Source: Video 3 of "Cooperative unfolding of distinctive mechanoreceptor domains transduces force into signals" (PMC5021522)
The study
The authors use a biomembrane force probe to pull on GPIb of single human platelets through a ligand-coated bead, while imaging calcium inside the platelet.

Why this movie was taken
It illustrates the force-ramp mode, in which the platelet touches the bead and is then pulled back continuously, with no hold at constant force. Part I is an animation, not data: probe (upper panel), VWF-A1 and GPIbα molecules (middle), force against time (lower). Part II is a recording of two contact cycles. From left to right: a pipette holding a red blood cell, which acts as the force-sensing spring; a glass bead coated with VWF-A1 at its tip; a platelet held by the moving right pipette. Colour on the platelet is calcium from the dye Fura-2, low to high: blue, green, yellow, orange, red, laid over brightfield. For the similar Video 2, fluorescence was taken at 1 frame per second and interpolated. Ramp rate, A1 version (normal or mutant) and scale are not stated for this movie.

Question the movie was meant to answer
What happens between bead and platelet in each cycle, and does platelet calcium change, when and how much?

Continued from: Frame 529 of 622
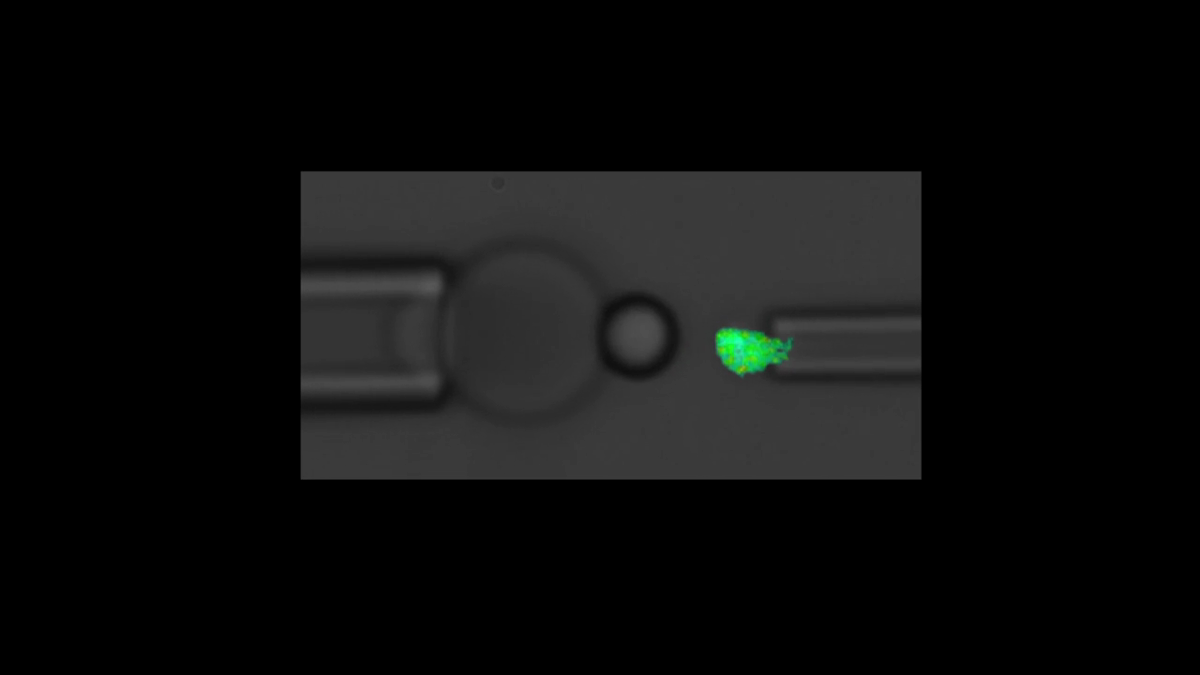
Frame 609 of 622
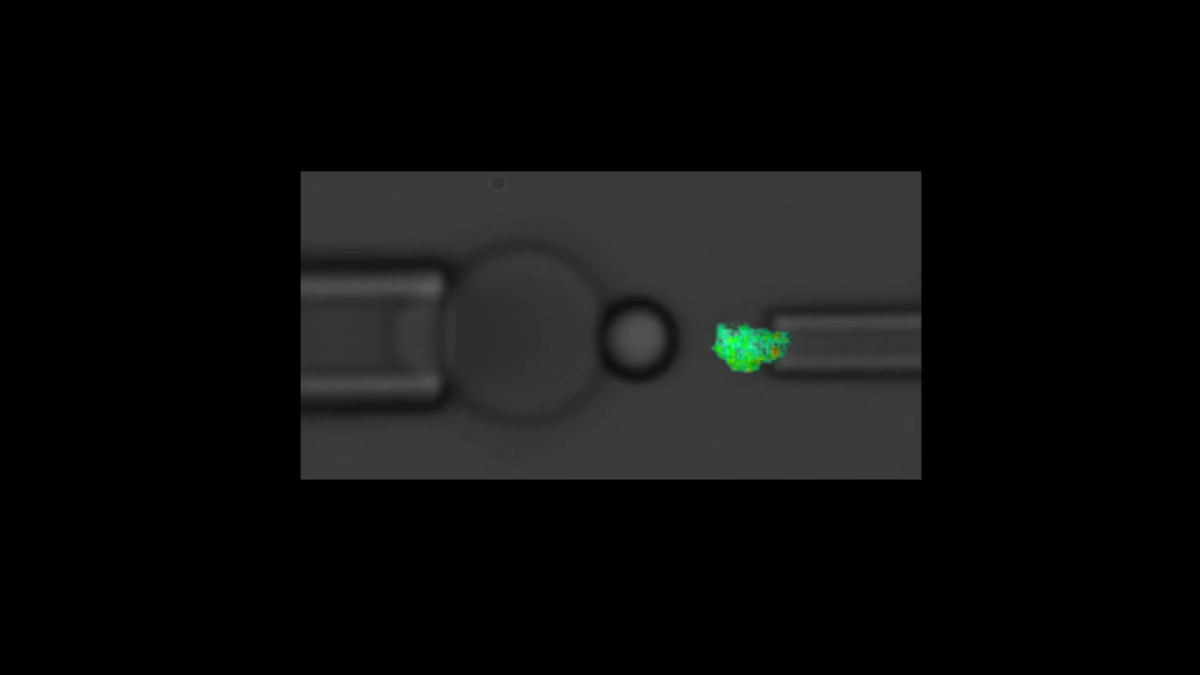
The platelet goes through a second touch, and this time it pulls the bead with it before letting go, so an adhesion probably formed between A1 and GPIb and was loaded by the withdrawal. During contact the platelet pushes the bead back by only about 1% of the bead's diameter. As it retreats, near frame 591, the bead follows it to about 3% of its diameter beyond rest, drawing out the red cell's front, and by frame 593 the bead has snapped back. Mere recoil from compression would stop near rest, as it did in the first cycle, so this overshoot is the real counterpart of the cartoon's ramp and rupture.

The tension is short and modest. If the bead is 2 µm wide and the spring about 0.3 pN/nm, as in the group's later protocol (PMC5660210), it reaches roughly 20 pN, perhaps more between sampled frames. It lasts about 0.15 s or less if the recording plays at 25 frames per second, as in Video 2. Whether one bond or several carried it cannot be told.

Fura-2 shows no spike. The whole-cell level stays low to middle through contact, pull and release, and the possible slight rise after the first cycle did not build, so it was probably flicker. A small higher patch appears at the pipette-held end after release, away from the contact, where thin dye and suction are likelier causes than GPIb signalling. A brief pull with weak calcium fits the β-type label, though a slow later response remains possible.

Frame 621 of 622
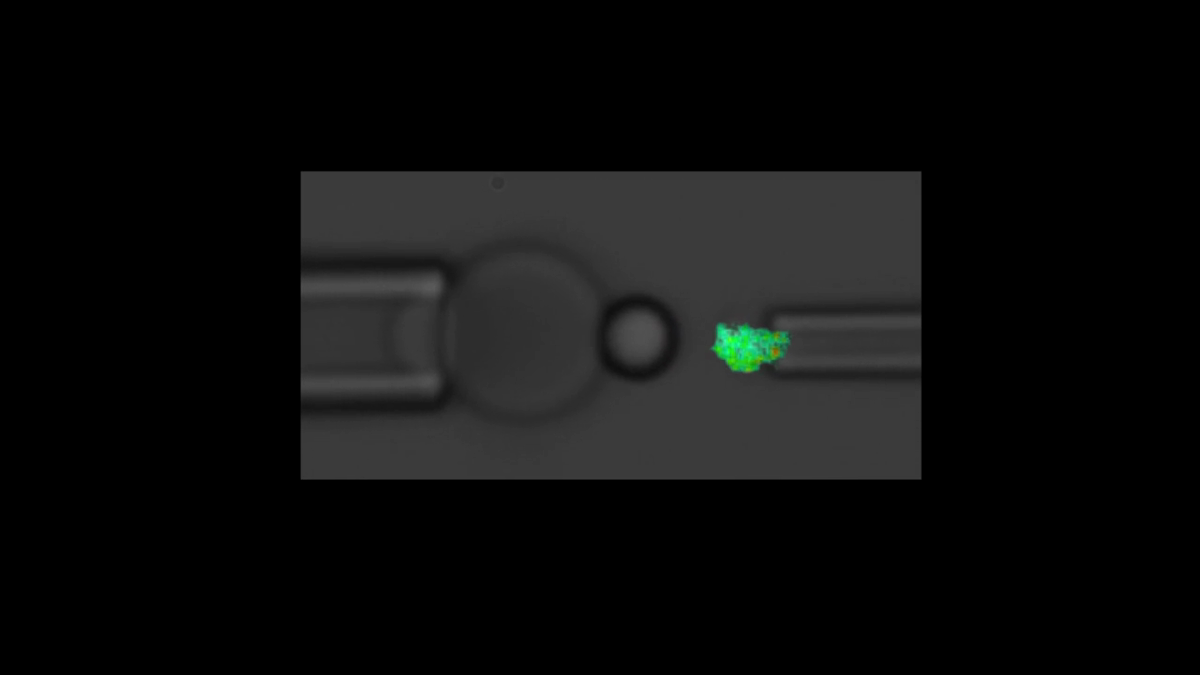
The platelet stays free of the bead to the end of the recording, with no new mechanical event: the gap stays open, the red cell stays round and the bead keeps its resting position, so nothing pulls on GPIb. The Fura-2 pattern repeats the previous one in detail because it is the same calcium sample carried over, and it cannot show that calcium held steady over this interval.

Taken together, the two cycles differ in mechanics but not clearly in calcium. The first ends without detectable tension; the second ends with a brief pull and rupture, the sign of adhesion. Calcium stays in the low-to-middle range throughout, with no tall spike. That is compatible with the authors' β-type label and with their idea that a brief ramp rarely leaves the juxtamembrane domain time to unfold and signal store release. It is not a test of that idea: unfolding cannot be seen here, and only one fresh calcium sample follows the rupture. Related work from the group followed platelet calcium for 200 s (PMC5660210), so the seconds shown here cannot exclude a delayed rise.

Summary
Platelets catch on damaged vessels when GPIbα binds VWF-A1, and force on that bond can also signal, reportedly by unfolding GPIbα domains and releasing stored calcium. In the authors' cartoon (to about frame 365), the platelet approaches for 0.85 s on the plotted axis, presses A1 against GPIbα at about −15 pN until about 2.85 s, then withdraws. Tension jumps to nearly 70 pN and the bond breaks at about 2.9 s. Force then stays near zero until the trace ends at about 3.8 s.

In the recording, a real platelet starts clear of the bead with low-to-middle Fura-2 calcium (frame 451). It touches the bead from about frame 485 to 511 and leaves without detectable tension. It touches again from about frame 561 to 587 and, as it withdraws, pulls the bead past its resting position near frame 591; the bead has snapped back by 593. The platelet is still free at frame 621. If the recording plays at 25 frames per second, as in Video 2, each contact lasts about 1.1 s and the whole recording about 7 s. The calcium pattern changes only every 25 frames or so, giving seven samples.

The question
The movie answers this largely. In the first cycle the platelet compresses the spring and separates, and the bead returns to rest without overshoot, so no bond, or only one too weak or brief to catch, was pulled. In the second cycle the bead follows the platelet about 3% of its diameter beyond rest, then recoils: probably an A1–GPIb adhesion loaded by the ramp and ruptured within about 0.15 s. Using the group's later values of a 2 µm bead and 0.3 pN/nm (PMC5660210), neither given for this movie, the tension is roughly 20 pN. Bond number and specificity are not shown.

Calcium stays low to middle across all seven samples, with small patches that shift and no change that can be assigned to a touch. By contrast, the platelet in the force-clamp movie (Video 2, labelled α-type) climbs from the low to the high part of the same type of scale. The recording therefore fits the "β-type" label at frame 377, which in related work means fluctuation near baseline or a gradual rise to an intermediate level after repeated brief ramped bonds (PMC5660210). It shows no gradual rise itself, and one calcium sample after the rupture cannot exclude a delayed one.

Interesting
1. The two cycles form a small natural comparison: similar contact, but tension only in the second, and no clear calcium difference. One brief bond may be too little to signal, and β-type calcium may need several. Low confidence from one pair. Test: follow each platelet for minutes and relate calcium to the number, peak force and duration of measured bonds.

2. During the second withdrawal the platelet backs away several times farther than the bead follows before rupture. The platelet body, or a thin membrane tether, may lengthen and soften the load on GPIb. Low confidence, because the contact zone is not resolved. Test: record bead and pipette position at high speed and look for a drop in stiffness before rupture, with and without actin disruption.

3. Calcium reads higher in small spots at the pipette-held end late on (frames 601–621), away from A1. Suction might stretch the membrane and admit calcium through Piezo1, which human platelets express (PMC5454102), but thin, noisy dye is likelier. Low confidence. Test: vary suction without touching the bead, remove external calcium or block Piezo1, and record raw ratios.

4. Compression lasts far longer than tension in both cartoon and recording, so it might itself cause weak calcium fluctuations. Related work weighs against this: platelets touched by uncoated-protein control (BSA) beads, forming no bonds, gave only minimal calcium (PMC5660210), and pressing harder did not raise A1 binding in mouse platelets (PMC5852038). Test: vary compression at fixed contact time, separating touches with and without measured bonds.

